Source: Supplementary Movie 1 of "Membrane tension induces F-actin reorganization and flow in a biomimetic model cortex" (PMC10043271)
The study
The authors build a minimal, cell-free model of the cell surface from giant liposomes, either empty or containing an actin or actin-and-myosin layer. They place them on adhesive surfaces and ask how the membrane and the cytoskeleton each contribute to mechanical behaviour.

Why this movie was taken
It is the basic description of an empty ("bare") liposome, with no actin or myosin inside. The membrane is egg phosphatidylcholine, cholesterol, a nickel lipid and 1% of the fluorescent lipid Oregon Green DHPE, which marks the membrane. The coverslip is coated with 10 mg/ml poly-L-lysine, whose positive charge attracts the negatively charged membrane. Left panel: DIC transmitted light. Right panel: DHPE fluorescence (shown in grey) in one confocal plane about 200 nm above the coverslip. The printed clock runs from 0.0 to 3.5 min over 34 frames, about 6 s apart; time zero is likely the first observation of the liposome, not the moment of contact. Scale bar 10 µm.

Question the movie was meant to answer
What happens over time to the contact area, shape and membrane of an empty liposome on a strongly adhesive surface?

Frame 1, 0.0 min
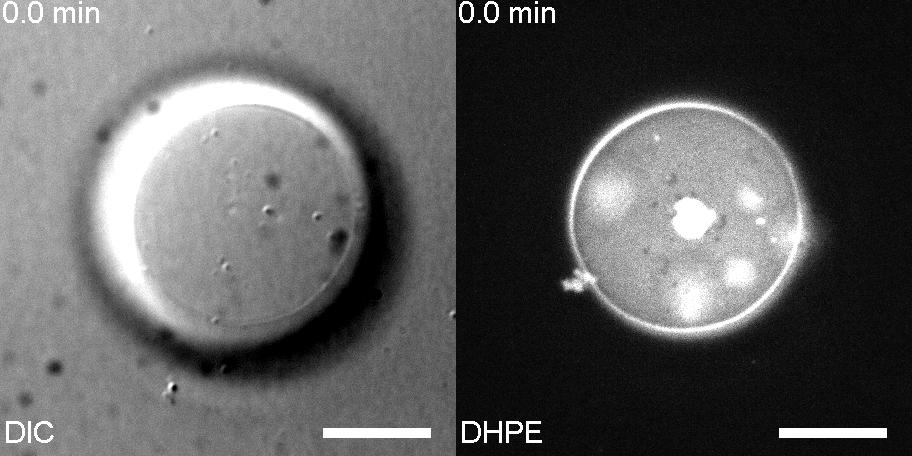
The system is a lipid bilayer closed around a fluid lumen, with no actin or myosin, so only the membrane and the enclosed volume can resist deformation. Poly-L-lysine attracts the negatively charged bilayer, and each patch that binds lowers the adhesion energy. Spreading flattens the liposome, which first uses up slack membrane and then raises tension. Because bilayers generally stretch only a few percent before rupturing, further spreading requires extra membrane or loss of lumen volume, for example through transient pores. The movie tests how a bare membrane meets that demand.

The liposome is already firmly spread but intact. DHPE fills a nearly circular disc about 21 µm across, as expected for bilayer lying against the coverslip, and its bright rim marks where the membrane turns upward into the free wall. In DIC the body is wider, roughly 26 µm, and overhangs this contact, so the liposome resembles a truncated sphere. The smooth, round edge suggests even adhesion and a taut membrane, though tension is not measured here. The brighter patches and central mass are probably smaller vesicles or lipid aggregates, the blurred ones lying above the focal plane; a lipid clump also clings to the rim outside. Small dark spots may be places where the membrane is not closely attached.

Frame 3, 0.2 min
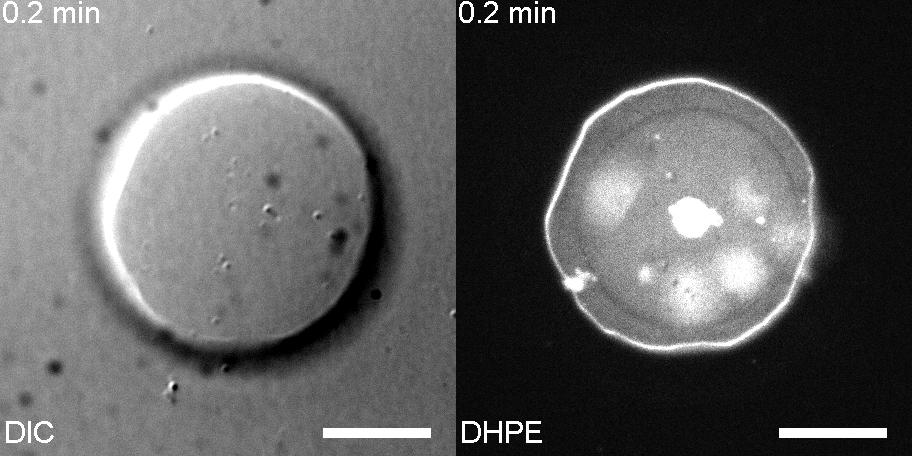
The bare liposome is still spreading: adhesion to poly-L-lysine pulls free side wall down onto the glass. The DHPE contact widens from about 21 to nearly 25 µm, roughly 35% more area, and already grows in the first 6 s. The body in DIC grows no wider, so the overhang narrows. If it remains cap-shaped, it has probably lost lumen volume, perhaps by leaking through short-lived pores, though no pore is visible.

The contact edge advances over a stationary lipid clump that first lay outside it, so the liposome is spreading rather than sliding. The smooth circle becomes faceted, suggesting local pinning or uneven adhesion. At 0.1 min bright puncta line the former contact edge and a zone 1-3 µm inside it, not the newly bound band. They are gone by 0.2 min, so they may be folds or buds pinched off where the wall first met the glass, which then flatten or detach. A faint dark ring then runs along that same original edge, and the newer membrane beyond it is dimmer. Stretching is one possibility; less time for anionic DHPE to gather on the polylysine is another.

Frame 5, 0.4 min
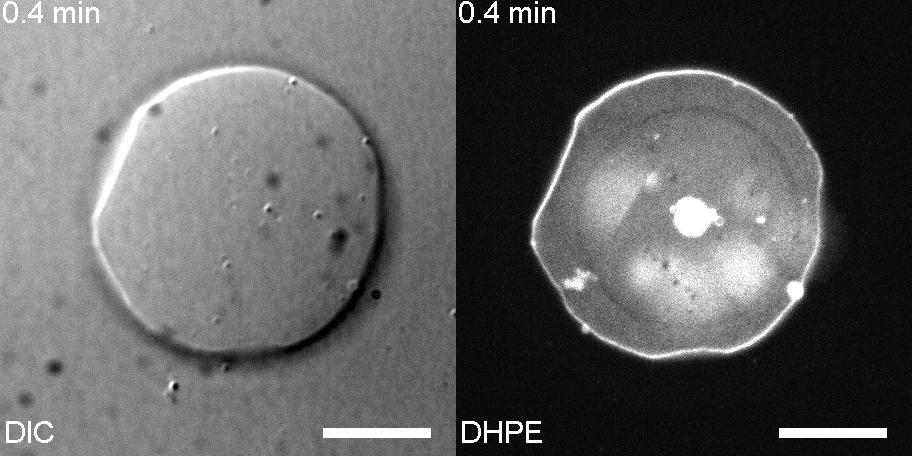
Adhesion is still flattening the liposome, but spreading has slowed. The contact grows from nearly 25 to about 26 µm across, roughly 14% more area, less than half the relative gain of the previous 12 s. The DIC outline now nearly coincides with the DHPE rim and its relief has weakened, so the overhang is almost gone and the free membrane has probably become a lower cap. With less free wall to lower, rising tension or lumen outflow may now limit the advance; neither is measured directly.

The edge moves in all directions, though not evenly: sharp corners separate straight or slightly inward-curved stretches, which supports uneven adhesion or local pinning. The stationary clump is now within the contact, and the dark ring stays put, recording the earlier boundary. A bright lipid body appears at the opposite rim, probably carried into focus by the descending wall. The diffuse internal patches broaden and partly merge, perhaps as vesicles are pressed toward the glass. The bilayer shows no visible rupture.

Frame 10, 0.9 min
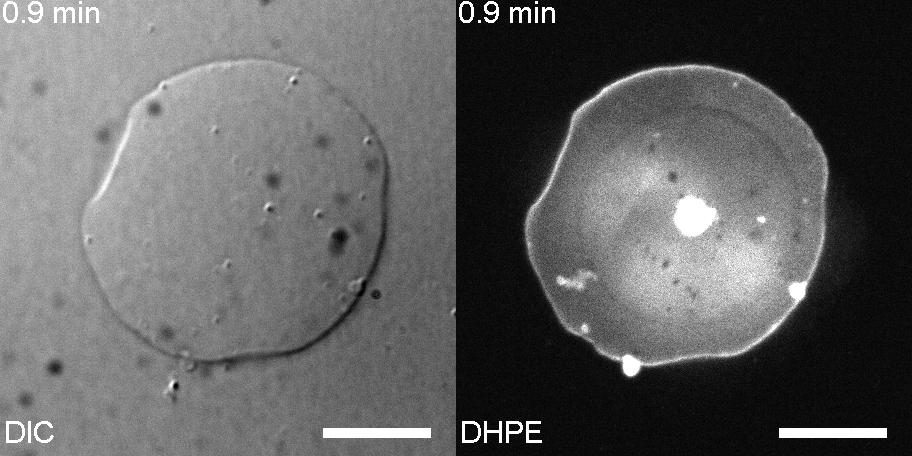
The liposome is approaching the end of its spreading while its body keeps flattening. The DHPE rim grows only from about 26 to 27.5 µm across, with its outer edge at 28 µm, roughly 9% more area in 30 s, mostly in the first 12 s. The DIC relief meanwhile fades to a thin outline matching the contact edge. A lower cap over a larger base again suggests lumen loss, probably through leakage, although no pore or rupture is visible. The rim also dims, consistent with less steep wall in the focal plane, though bleaching could contribute.

From about 0.8 min a very faint DHPE glow begins to spread outside two sides of the contact, over glass that had been dark. It may be lipid starting to creep off the contact edge.

Pinning is now clearer: the edge dents around a small lipid particle, then passes it, while one inward-curved stretch lags behind its neighbours and deepens. At about 0.7 min a bright lipid body appears at the lower rim and becomes compact, either a vesicle carried down with the wall or newly gathered membrane. The inner patches blur together, perhaps as vesicles are compressed or the descending upper membrane adds haze.

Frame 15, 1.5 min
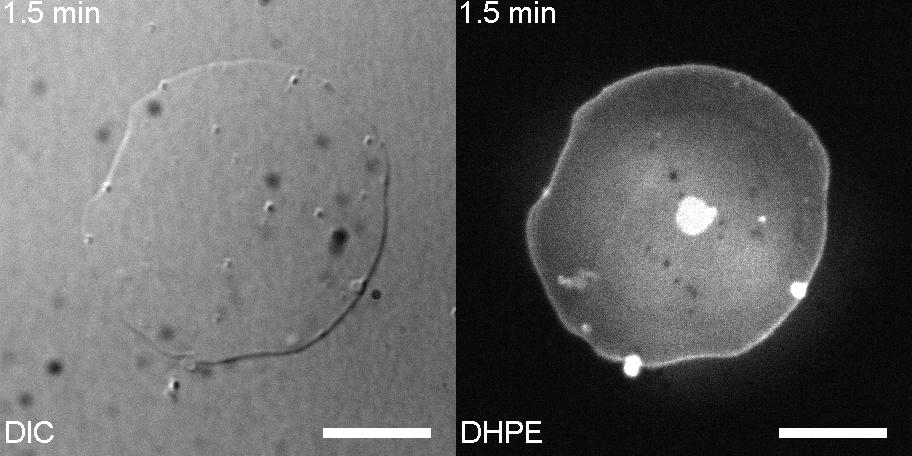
The liposome has stopped spreading but continues to flatten, and fluorescent lipid is now probably leaving it along the glass. The DHPE contact stays near 28 µm across with the same corners and inward-curved stretches, so adhesion, membrane tension and local pinning now roughly balance at the edge. Meanwhile the DIC outline thins and breaks into gaps, although nearby particles remain sharp, making defocus an unlikely cause. A lower cap on a fixed base would have to lose lumen volume, which strengthens the case for slow leakage, though no pore is visible.

A faint, graded DHPE halo brightens outside the rim on several sides and reaches 4-6 µm from it on the brightest side. It grows while the contact itself dims, so it is not glare, and it probably marks DHPE or whole lipid spreading over the polylysine as a dilute film. That would give surplus roof membrane a way out as the cap shrinks.

At about 1.2 min, compact lipid bodies appear on two inward-curved stretches of the rim. The lower one soon disappears, while the other persists but dims. They may be gathered membrane or vesicles trapped in the narrowing wedge at the edge.

The inner patches soften into a broad central haze, which fits the upper membrane settling closer to the glass. The rim dims further, through a shallower wall, bleaching or both. The contact shows no rupture.

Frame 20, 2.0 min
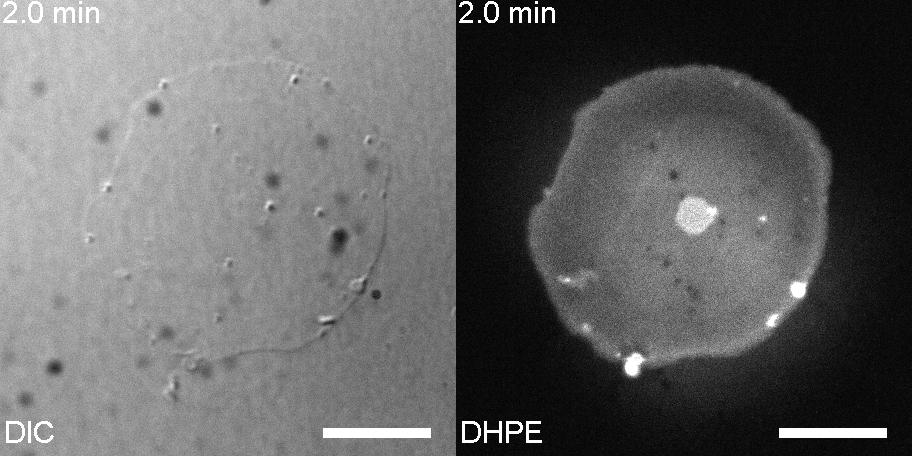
The liposome keeps flattening on a fixed footprint: the DHPE contact stays near 28 µm across with the same corners and inward-curved stretches. From about 1.7 min the sharp rim softens into a diffuse band 1-2 µm wide, and its crest shifts inward by about 0.4 µm. This fits the free membrane meeting the glass at an ever shallower angle, so that more of it lies within the optical section beside the bound bilayer. Bleaching probably contributes, since the central lipid mass dims too, but it would not widen the rim. The nearly vanished DIC outline also indicates a thinning lumen, so fluid is probably still leaking out although no pore is visible.

The DHPE halo on the glass outside keeps brightening and now extends 6-9 µm from parts of the rim. Small dark spots within it, just outside the lower rim, suggest a film interrupted by surface debris rather than light scattered from above. Lipid is therefore probably leaving the liposome before any rupture is seen.

A compact lipid body appears on the lower rim by 1.9 min in both channels. A blurred body had been drifting nearby in DIC, so this is probably a vesicle caught in the closing wedge rather than newly gathered membrane. The neighbouring rim body gains a lobe, perhaps by similar trapping. The interior haze evens out, as expected for a lower roof, and the contact remains unruptured.

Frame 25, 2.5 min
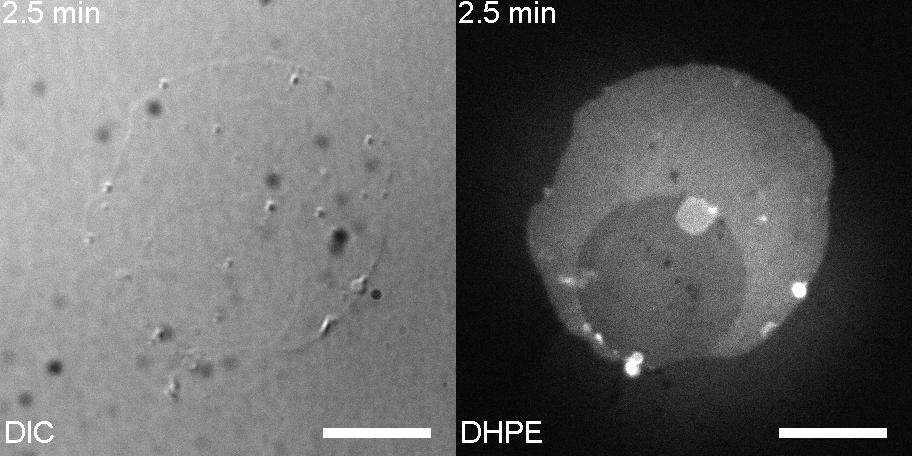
The liposome ruptures: a large hole has probably opened in its free upper membrane and keeps widening, while the bound lower bilayer survives. A dimmer disc starts beside the bright lipid clump at the lower rim, is about 4 µm across by 2.1 min and reaches 16 µm by 2.5 min. It stays well above background and keeps the same fixed dark spots, as expected if one bilayer remains where two lay close together. The surroundings are only about 1.4 times brighter than the disc, less than twofold, so the roof may carry less DHPE or lie partly outside the optical section. Local lift-off of the membrane is a less likely alternative.

Adhesion-generated tension probably pulls the hole open, while line tension rounds its edge. Radial growth slows from about 0.3 to 0.2 µm/s, but once the hole is established it clears a nearly steady 8 µm² of roof per second. Drag across the thin water film, or the rate at which lipid can leave at the rim, could set that pace.

As the hole opens, the bright rim vanishes and the outer contact brightens until the surrounding DHPE is even, suggesting that the remaining lumen drains and the roof settles. The footprint hardly expands. The halo outside keeps growing but shows no surge, so it is a plausible but unproven route for the retracting lipid. In other double bilayers the lower sheet stays fixed and lipid from a ruptured upper sheet moves to the edges, onto the substrate [PMC5102442]. The central lipid mass stays put but dims as the edge reaches it, so it is probably anchored below.

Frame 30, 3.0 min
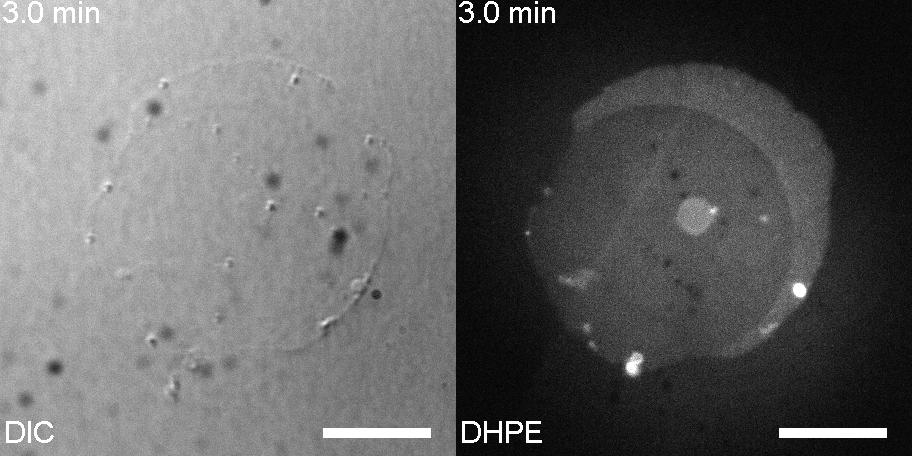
The ruptured upper membrane keeps retracting, leaving the bound lower bilayer exposed across most of the contact. The hole grows from about 16 to 24 µm across and its radial growth slows from roughly 0.2 to 0.12 µm/s, yet it still clears about 8 µm² of roof per second. It reaches much of the far side of the rim, leaving a doubled crescent along the opposite side. Where the roof has gone, the fixed dark spots and a faint straight line persist and DHPE still fills the original outline, which strengthens the roof-rupture reading over lift-off.

The retracting lipid does not pile up: the footprint does not grow, the hole edge shows no thick rim, and the crescent stays about 1.4 times as bright as the exposed bilayer. Both dim together, as bleaching would cause. The DHPE halo outside continues to spread, so some roof lipid probably flows around the contact edge and out over the glass, though material lost above the optical section cannot be excluded.

The central lipid mass stays anchored and keeps its size and outline as the hole edge passes, while its border becomes crisper, as expected once the overlying roof is gone. It is probably a small vesicle flattened on the lower bilayer, since it stays brighter than even the doubled crescent.

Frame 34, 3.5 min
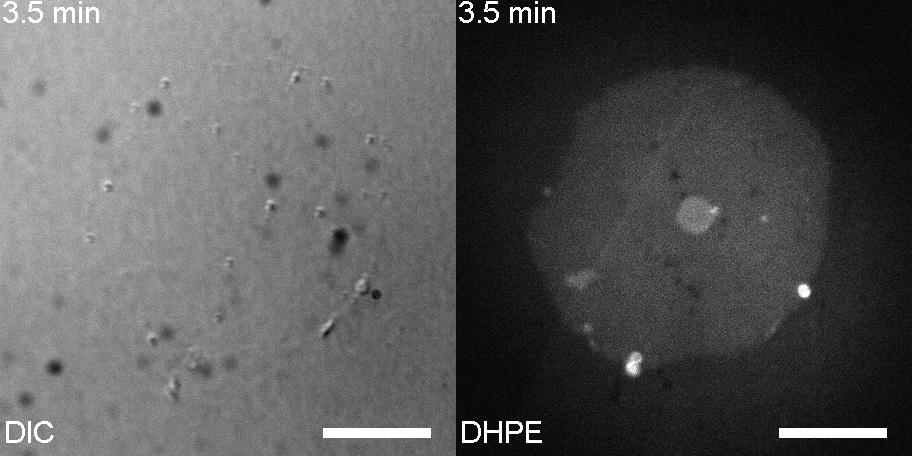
The ruptured liposome finishes opening into a single supported bilayer, and no closed lumen is evident across the contact. The doubled crescent, the last of the roof, narrows from about 4 to under 2 µm between 3.0 and 3.3 min while its ends shorten along the rim, and it is gone by 3.4 min. The strip clears within one frame, but its 55-60 µm² is close to what the hole had cleared in each earlier frame, so its disappearance needs no late acceleration. A bright lipid body at the rim jumps about 0.4 µm outward by 3.3 min as the roof edge passes, perhaps released from its pull. The DIC outline has almost vanished by 3.5 min, as expected once no raised wall bends the light.

The bound bilayer keeps its outline near 28 µm, its fixed dark spots and its fairly even DHPE, so it survived the rupture, held by poly-L-lysine. It neither grows nor brightens as the roof disappears, while the graded DHPE halo now covers much of the glass around it. Lipid spreading from the rim therefore probably took at least part of the roof, though the movie does not trace it directly. The footprint edge stands out less at the end, partly because the glass beside it now carries this signal. The central disc persists, which still fits a flattened vesicle on the lower bilayer.

Without a cytoskeleton, the membrane spread, flattened, then tore on this strongly adhesive surface.

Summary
An empty liposome resists adhesion only with its membrane and its enclosed fluid. Poly-L-lysine pulls the anionic bilayer down, while membrane tension and trapped volume oppose spreading. At 0.0 min the liposome was a tall body about 26 µm wide on a 21 µm contact. The contact rim reached nearly 25 µm by 0.2 min, 26 µm by 0.4 min and 27.5 µm (outer edge 28 µm) by 0.9 min, with local pinning making its edge uneven. The footprint then held while the DIC outline faded through 2.0 min, so the lumen was probably leaking, though no pore was seen. From about 0.8 min a dim DHPE halo spread over the surrounding glass, so lipid was probably leaving the liposome well before rupture.

At about 2.1 min a round hole, probably in the free upper membrane, appeared beside a lipid body at the rim. It widened to 16 µm by 2.5 min and 24 µm by 3.0 min, clearing a nearly steady 8 µm² per second, and the last of the roof was gone by 3.4 min. The bound bilayer remained as a supported sheet with its outline and fixed dark spots preserved.

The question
On this strongly adhesive surface, the bare liposome's contact area rose by roughly 60-65%, about four fifths of it within the first 0.4 min, then reached a plateau. Its shape changed from an overhanging body to a very flat cap, and its free membrane then ruptured, leaving one adherent bilayer.

The movie answers clearly for contact area (0.0, 0.4 and 1.5 min) and for the final collapse (2.5 and 3.5 min). It answers only partly for the mechanism, because height, volume and tension are not measured and roof rupture is inferred from the dimmer region. It shows one liposome without a cytoskeletal comparison, so it cannot show what actin would change.

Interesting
1. The liposome may lose both fluid and membrane. A truncated sphere with the initial dimensions would have about 2,000 µm² of membrane, whereas two flat bilayers 28 µm across hold about 1,200 µm². The halo that spreads 6-9 µm beyond the rim shows where some lipid may go, and in other double bilayers lipid from a ruptured upper sheet moves onto the substrate at the edges [PMC5102442]. Confidence is moderate for fluid loss and for lipid escape along the glass, but low for the amounts, since DHPE alone might transfer. Fast z-stacks with a lumen dye and a second, neutral membrane dye would test it.

2. The hole opens beside a rim lipid body and removes roof at a nearly constant area rate. The body may seed rupture, and drag between the bilayers or lipid exit at the rim may set the rate. Confidence is low for seeding, with one event, moderate for the steady rate and low for its cause. Many liposomes could be scored for rupture site and opening rate, and medium viscosity varied.

3. A dark ring marks the original contact edge from 0.2 min, where puncta had briefly lined up at 0.1 min, suggesting that early-bound membrane stays put and differs from later-bound membrane. Confidence is low. FRAP across the ring and a neutral membrane dye would separate immobility from DHPE enrichment.

